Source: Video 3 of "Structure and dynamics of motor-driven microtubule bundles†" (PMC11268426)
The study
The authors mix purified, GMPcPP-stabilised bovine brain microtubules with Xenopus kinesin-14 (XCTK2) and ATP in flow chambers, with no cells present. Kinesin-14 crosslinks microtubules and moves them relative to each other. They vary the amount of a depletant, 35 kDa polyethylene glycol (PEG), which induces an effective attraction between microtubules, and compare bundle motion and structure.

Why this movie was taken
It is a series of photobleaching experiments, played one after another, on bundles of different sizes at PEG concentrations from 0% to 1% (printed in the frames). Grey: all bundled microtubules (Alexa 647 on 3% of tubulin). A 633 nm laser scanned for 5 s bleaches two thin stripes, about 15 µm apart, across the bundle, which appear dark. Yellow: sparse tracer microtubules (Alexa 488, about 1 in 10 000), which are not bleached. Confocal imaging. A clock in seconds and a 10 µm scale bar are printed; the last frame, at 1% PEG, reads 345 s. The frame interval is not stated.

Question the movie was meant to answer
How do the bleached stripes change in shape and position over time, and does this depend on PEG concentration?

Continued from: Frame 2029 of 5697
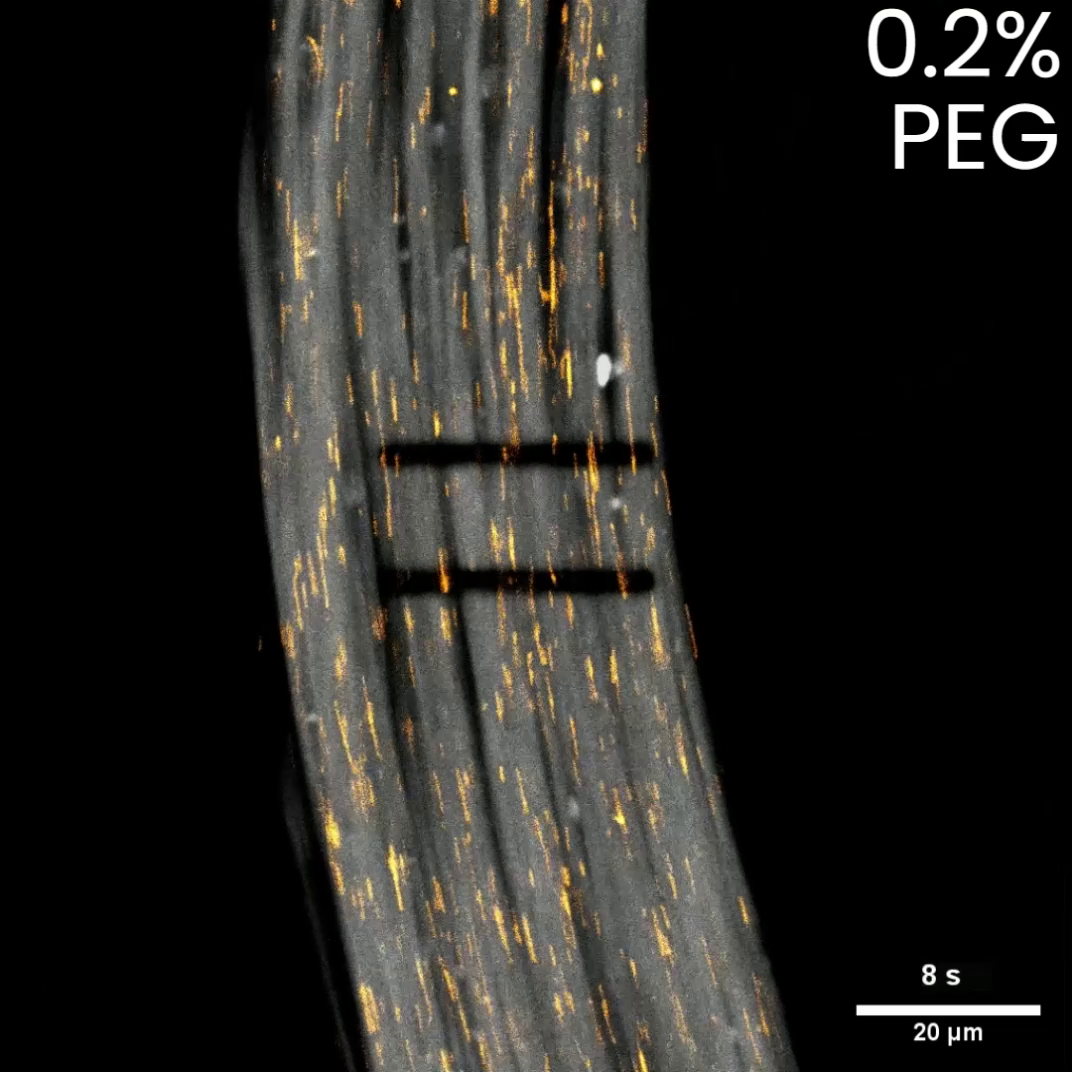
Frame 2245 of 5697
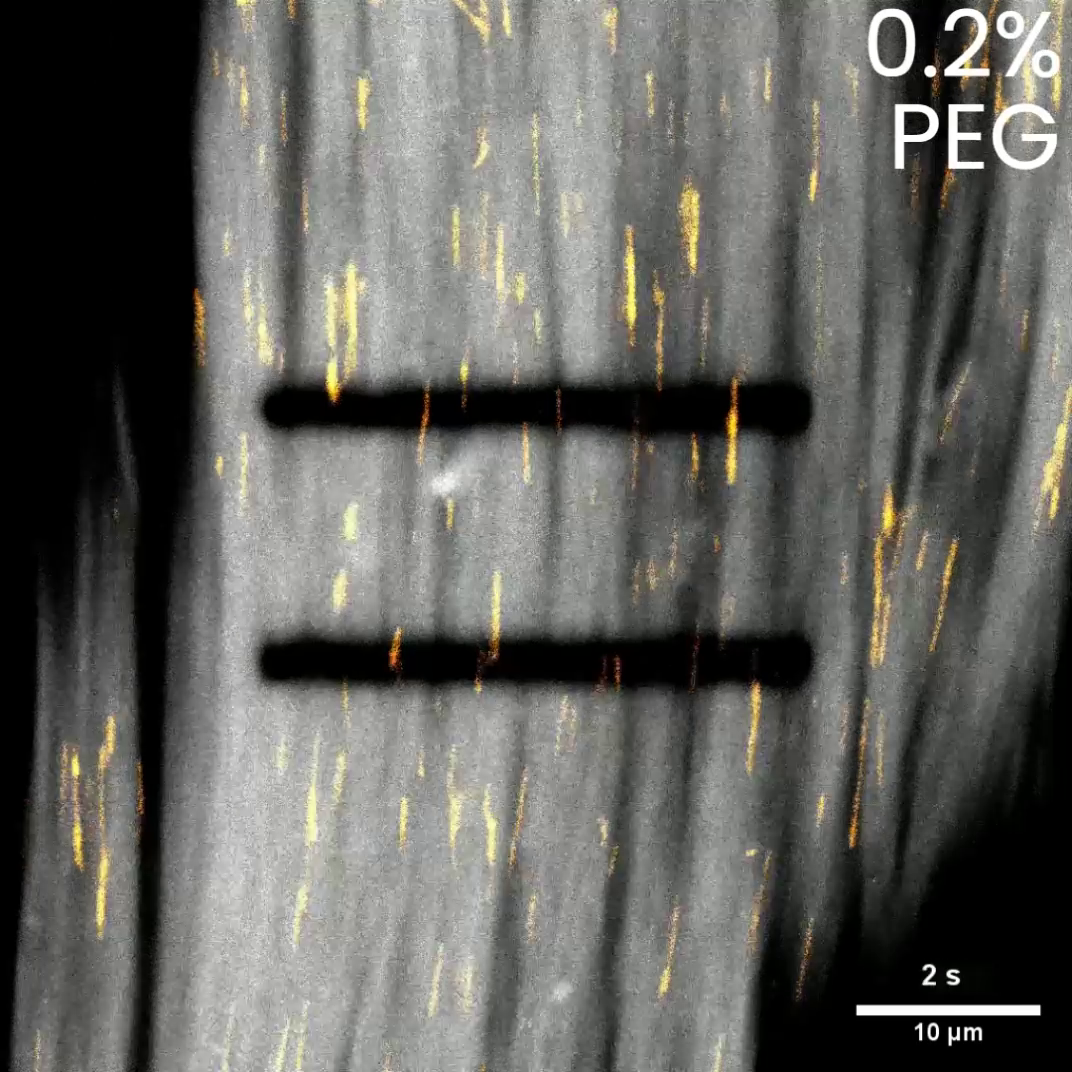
XCTK2 also slides opposed microtubules through each other in the third, much wider 0.2% PEG bundle. Each stripe first broadens, then becomes a pair roughly 3.5 µm apart by 92 s, 5–6 µm by 139 s and 6.5–7 µm by 176 s. That is about 40 nm/s, so greater width again brings no clear slowing.

The stripes end partway across the bundle, and their lateral boundary stays recognisable as the lines fade. Filaments therefore move mainly along the axis, with little sideways mixing between strands. Near the outer edge beside the large aggregate, the line moving down the bundle looks darker, probably from a local excess of that polarity. The whole assembly also drifts about 15 µm sideways and some 7 µm lengthwise, the latter mostly before 139 s, while line separation keeps growing. Sliding therefore does not track this bulk motion.

Another broad, multi-strand bundle is now 2 s into its run, with sharp single stripes about 14 µm apart, too early to show sliding.

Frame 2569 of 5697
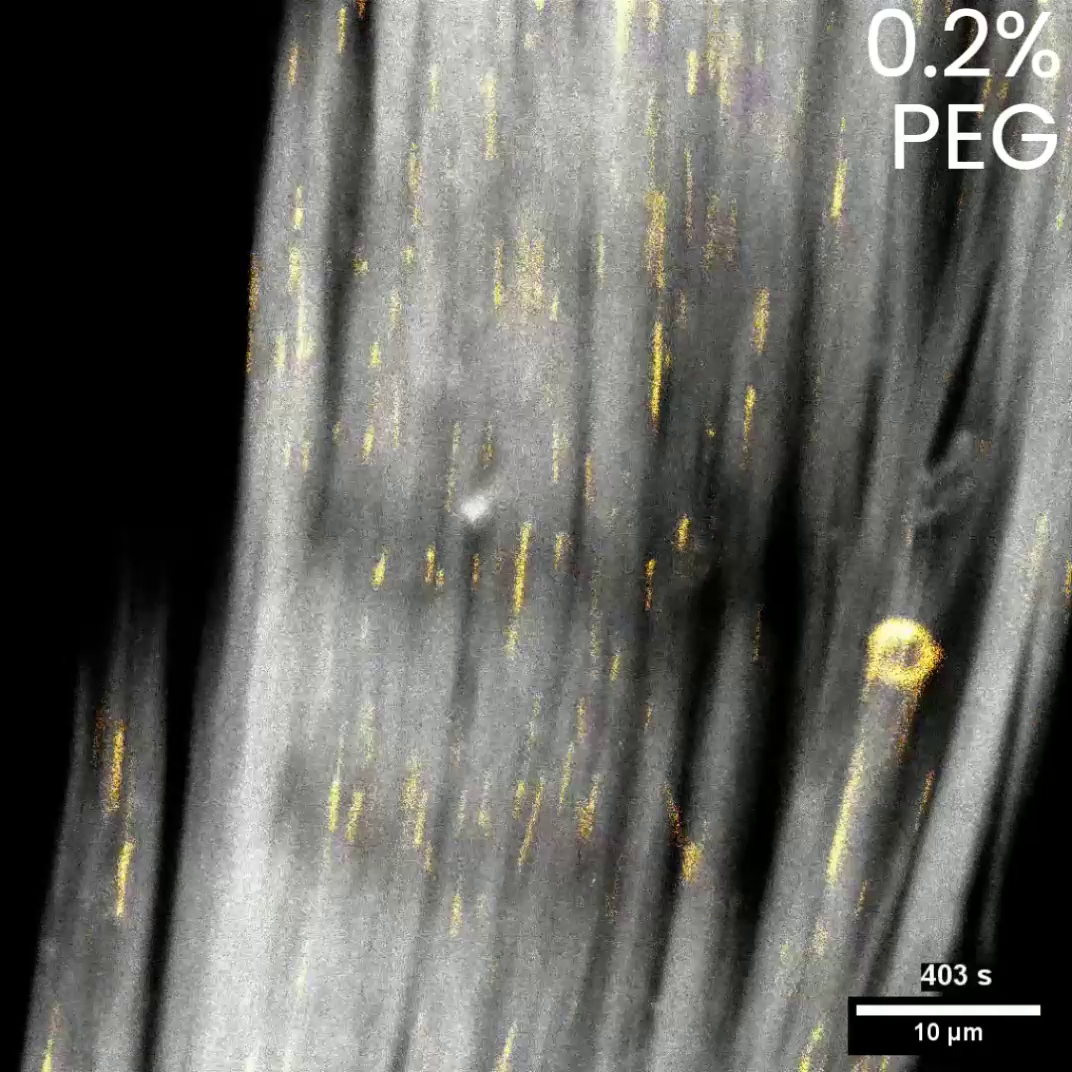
XCTK2 keeps sliding the two microtubule populations through one another in this broad 0.2% PEG bundle. Stripe pairs are roughly 3 µm apart at 75 s, 6 µm at 136 s and 8 µm at 208 s, again about 40 nm/s. The lines moving down the bundle stay about 14–15 µm apart, showing little net stretching. They remain visible at 403 s, and the upper one probably now overlaps upward-moving filaments from the lower stripe, since relative sliding at this rate would have covered about one stripe spacing.

Toward the left edge the downward line is darker, suggesting a local excess of that polarity. Beside the bright aggregate, a small bleached patch hardly moves, perhaps a locally parallel or anchored strand. The downward lines also tilt, partly because the bundle leans, though shear may contribute.

On a loose strand alongside, tracer-labelled filaments already bridge its width as a small arch by 75 s, between straight tracers lying along its two sides. The arch grows downward, closes into a ring about 4 µm across by 232–269 s, then brightens and moves down along the strand by 403 s, as though more filaments wind onto it. Motor-driven buckling and coiling is a plausible cause.

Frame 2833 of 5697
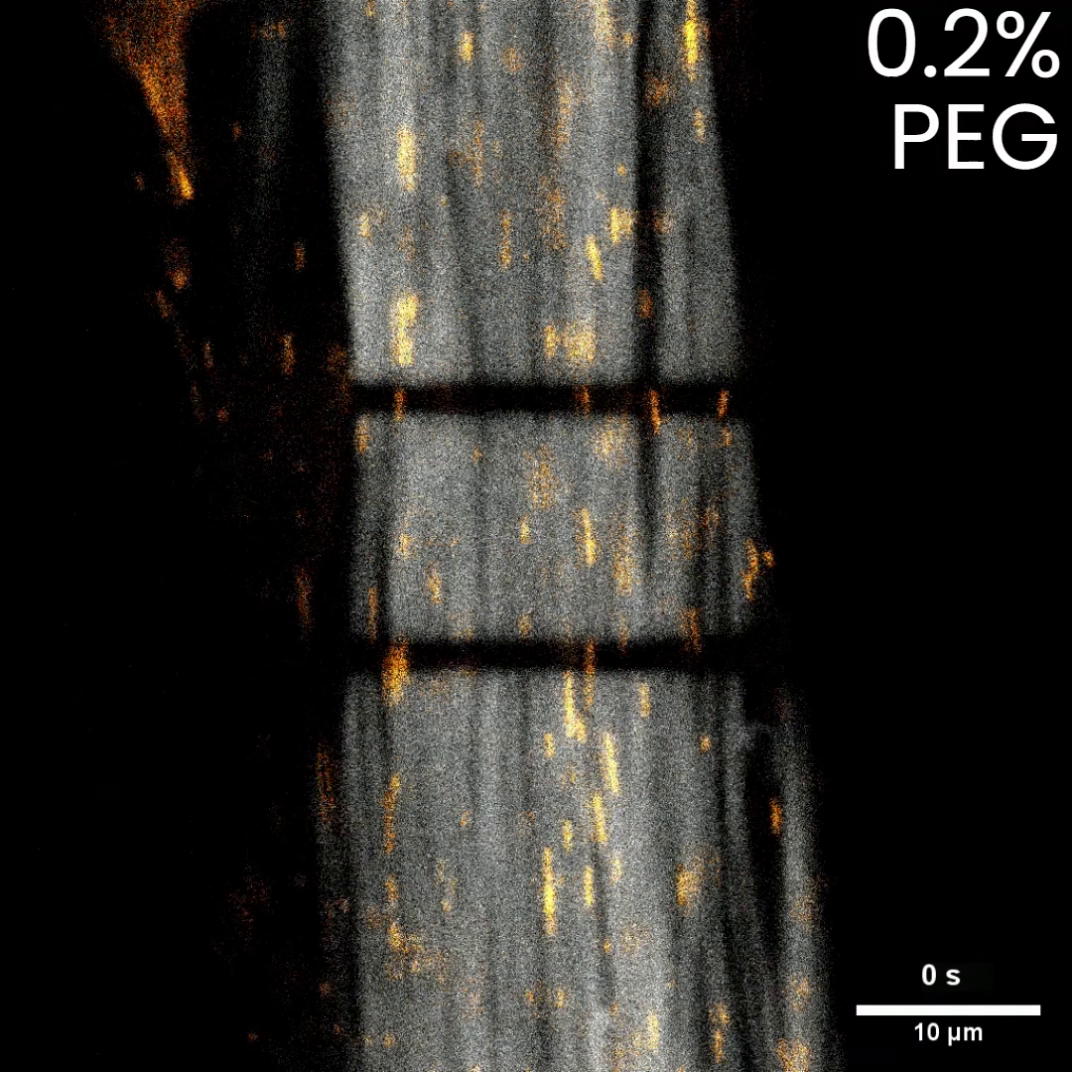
XCTK2 keeps driving microtubule interpenetration at 0.2% PEG in two more bundles, with no sign that this concentration has a slower regime. In the first, each stripe is a pair about 2 µm apart at 34 s, 4.5 µm at 95 s and 7 µm at 145 s, or about 45–50 nm/s, at the upper end of the earlier range. Motion is lopsided: lines moving away from the branching end travel roughly 6 µm by 145 s, their partners less than 1 µm. Tracers agree, with several shifting about 2 µm that way in 61 s while others stay put or creep back. Partial anchoring or drag on one population is a plausible cause.

The second, narrower bundle splits at the same pace: its stripes, merely broadened at 31 s, are pairs about 2.6 µm apart at 58 s, 4 µm at 92 s and 5.5–6 µm at 130 s, or about 44 nm/s. It too is lopsided, with one line of each pair advancing about 5 µm while the other stays almost still. A bright aggregate and some tracers scarcely move, while others shift by roughly 2 µm, so bulk drift is small.

A broad third bundle is at 0 s, its stripes single, sharp and about 14 µm apart, crossed by unbleached tracers.

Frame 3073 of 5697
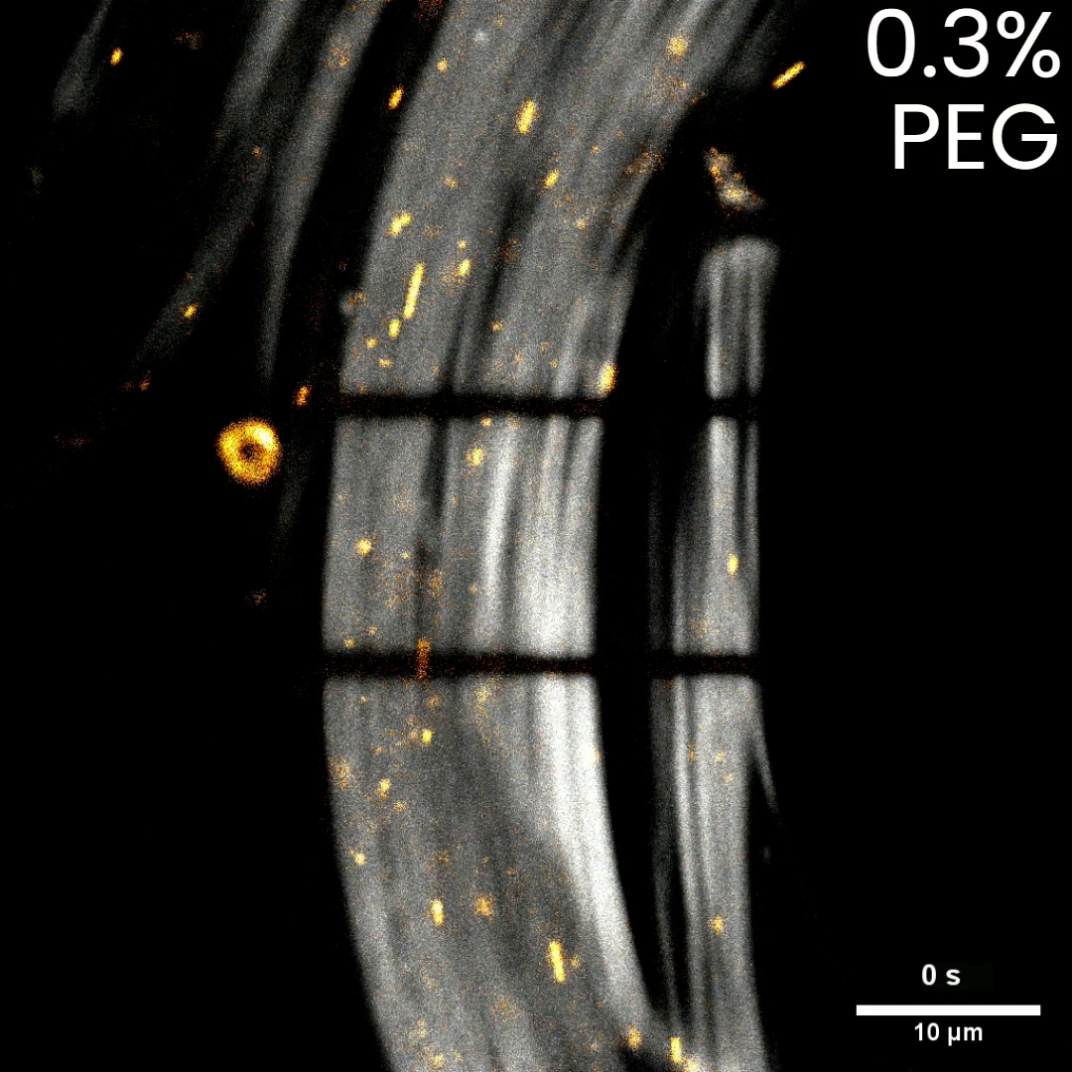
XCTK2 slides the two populations through one another in the last broad 0.2% PEG bundle at the usual pace. Each stripe broadens by 49 s, then resolves into pairs roughly 4–4.5 µm apart at 95 s, 6–6.5 µm at 145 s and 8.5 µm at 194 s, or about 45 nm/s. The split is very lopsided: one population's lines advance some 9–10 µm by 194 s, while the partners move only about 1 µm. Drag or attachment probably holds the second population back. Several interior tracers travel with the advancing lines, whose spacing stays near 14 µm, so that population moves with little stretching. By 240 s the marks have nearly blurred away, but the bundle remains intact.

At 0.3% PEG, a curved bundle and a neighbouring strand have just been bleached, with stripes still sharp and single. Brighter filaments along the inner side may be more densely packed. A tracer-labelled ring about 3.5 µm across lies outside, perhaps coiled microtubules, though its formation was not seen.

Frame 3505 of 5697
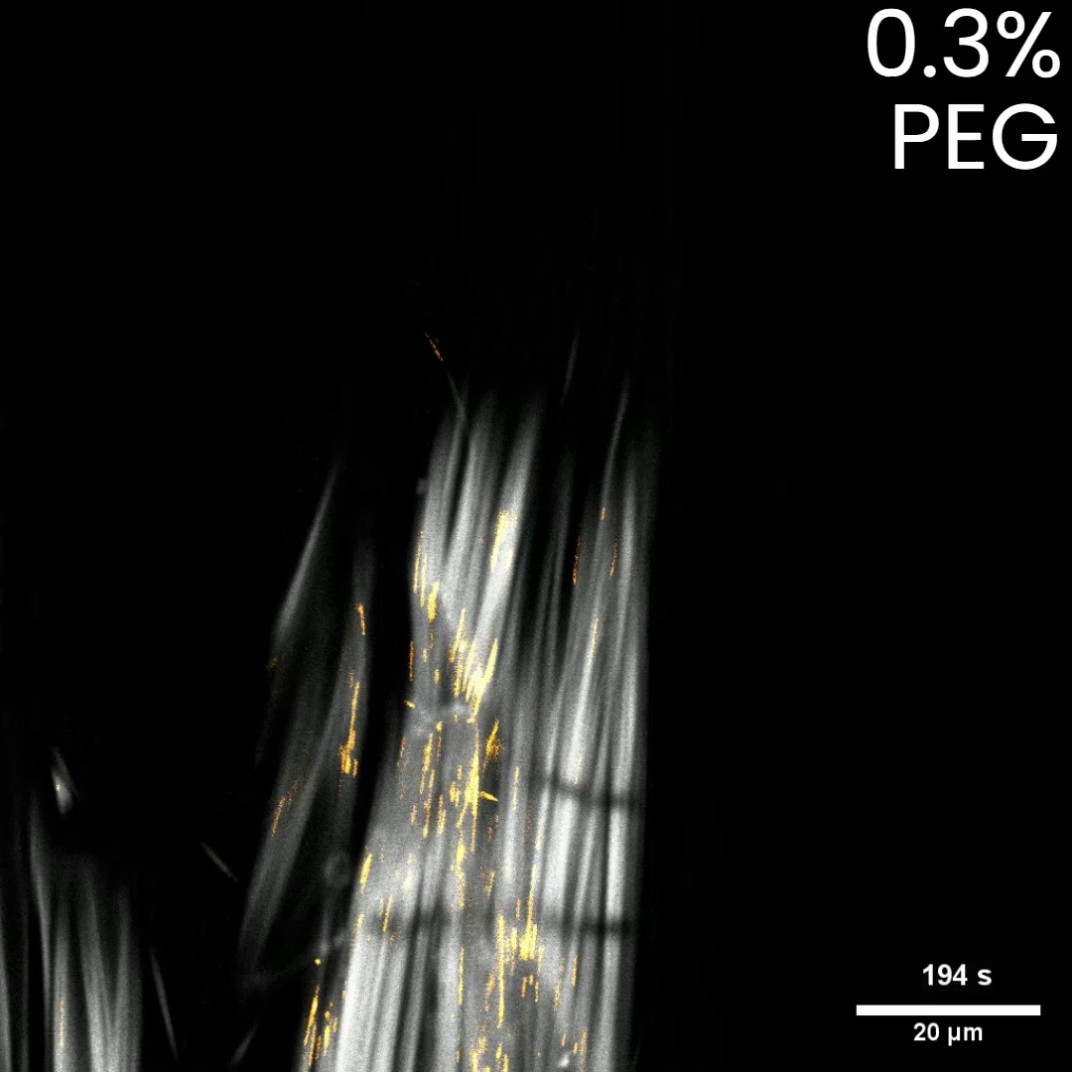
At 0.3% PEG the bundles separate into two dynamic states, and for the first time whole strands show no detectable sliding. In the curved bundle, stripes across the brighter inner strands and the neighbouring strand are still single, sharp and nearly black at 84 s. In the dimmer outer strands the same stripes have smeared over several micrometres, as expected if XCTK2 is still driving opposed filaments through one another there. This supports the earlier guess that brighter strands are more densely packed: depletion probably condenses some strands until neighbours lock together. Strands of uniform polarity would also keep single stripes, and the stripes cannot separate these explanations.

The second bundle repeats the pattern at 145 s. In the third, stripes persist in the bright strands at 194 s but blur through the dimmer, tracer-rich part. That bundle's stripes and frayed end both travel about 20 µm in the last 84 s, mostly bulk movement. Stripe spacing stays near 14 µm, so any net extension is small, while the tilting upper stripe suggests shear between strands.

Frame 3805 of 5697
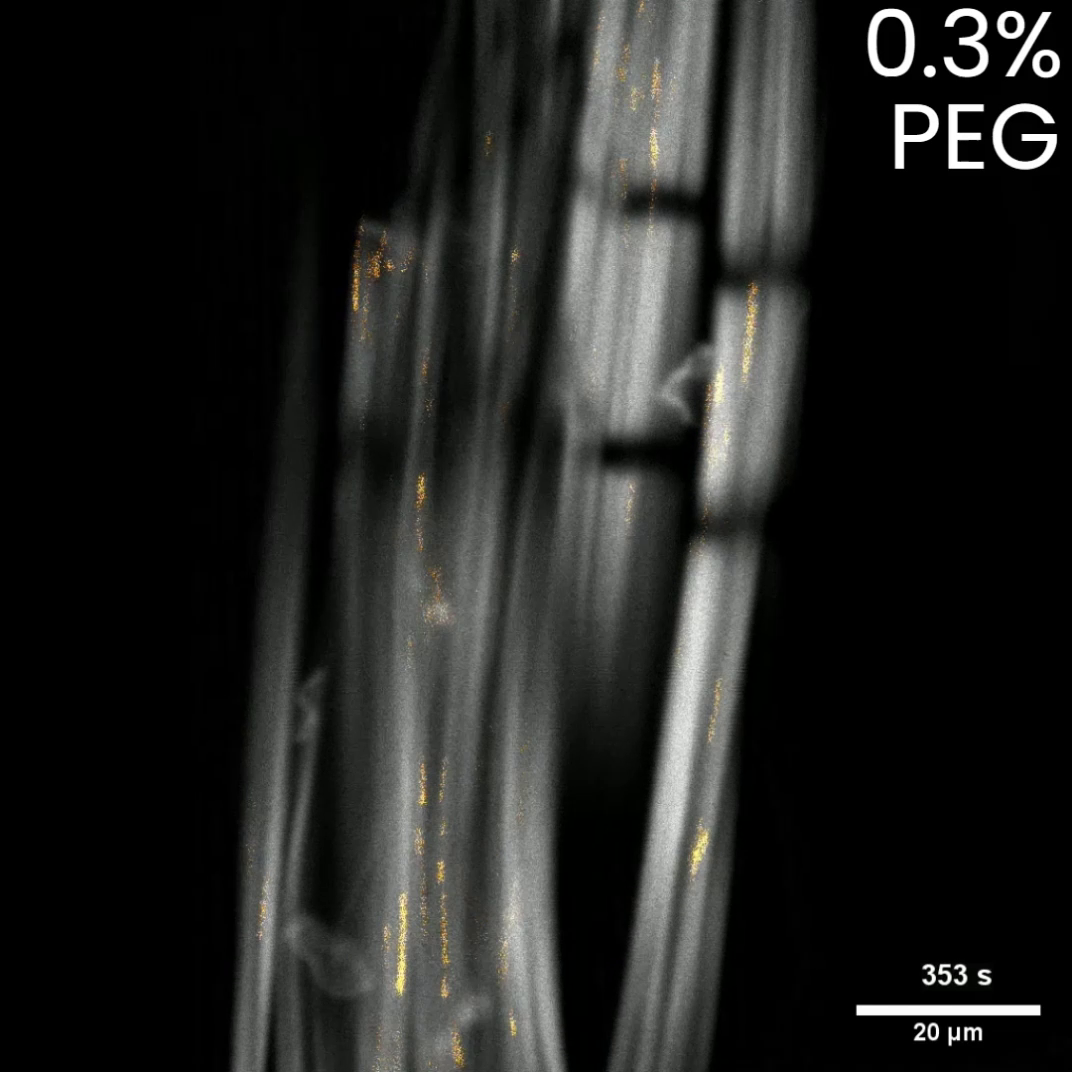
At 0.3% PEG, relative motion is now concentrated at boundaries between strands: a bright strand and its outer neighbour shear past each other while each keeps its own pair of single, sharp stripes. Their stripes nearly line up at 52 s but are offset by about 0.3 of the stripe spacing at 353 s, and spacing within each strand stays constant, so both move as nearly rigid blocks. The whole assembly drifts lengthwise, with the outer strand lagging. The sharp step fits XCTK2 walking across the interface between locked or uniform-polarity strands, though drag on the outer one could contribute.

The bright strand's stripes fade progressively from the side facing the dimmer strands, suggesting that microtubules still interpenetrate at this margin while the core stays locked. In the dim strands the stripes smear, and one narrow strand draws its upper stripe ahead into a peak, again showing shear.

By this clip's bar the stripes are about 27 µm apart, not 14–15, so absolute speeds are uncertain.

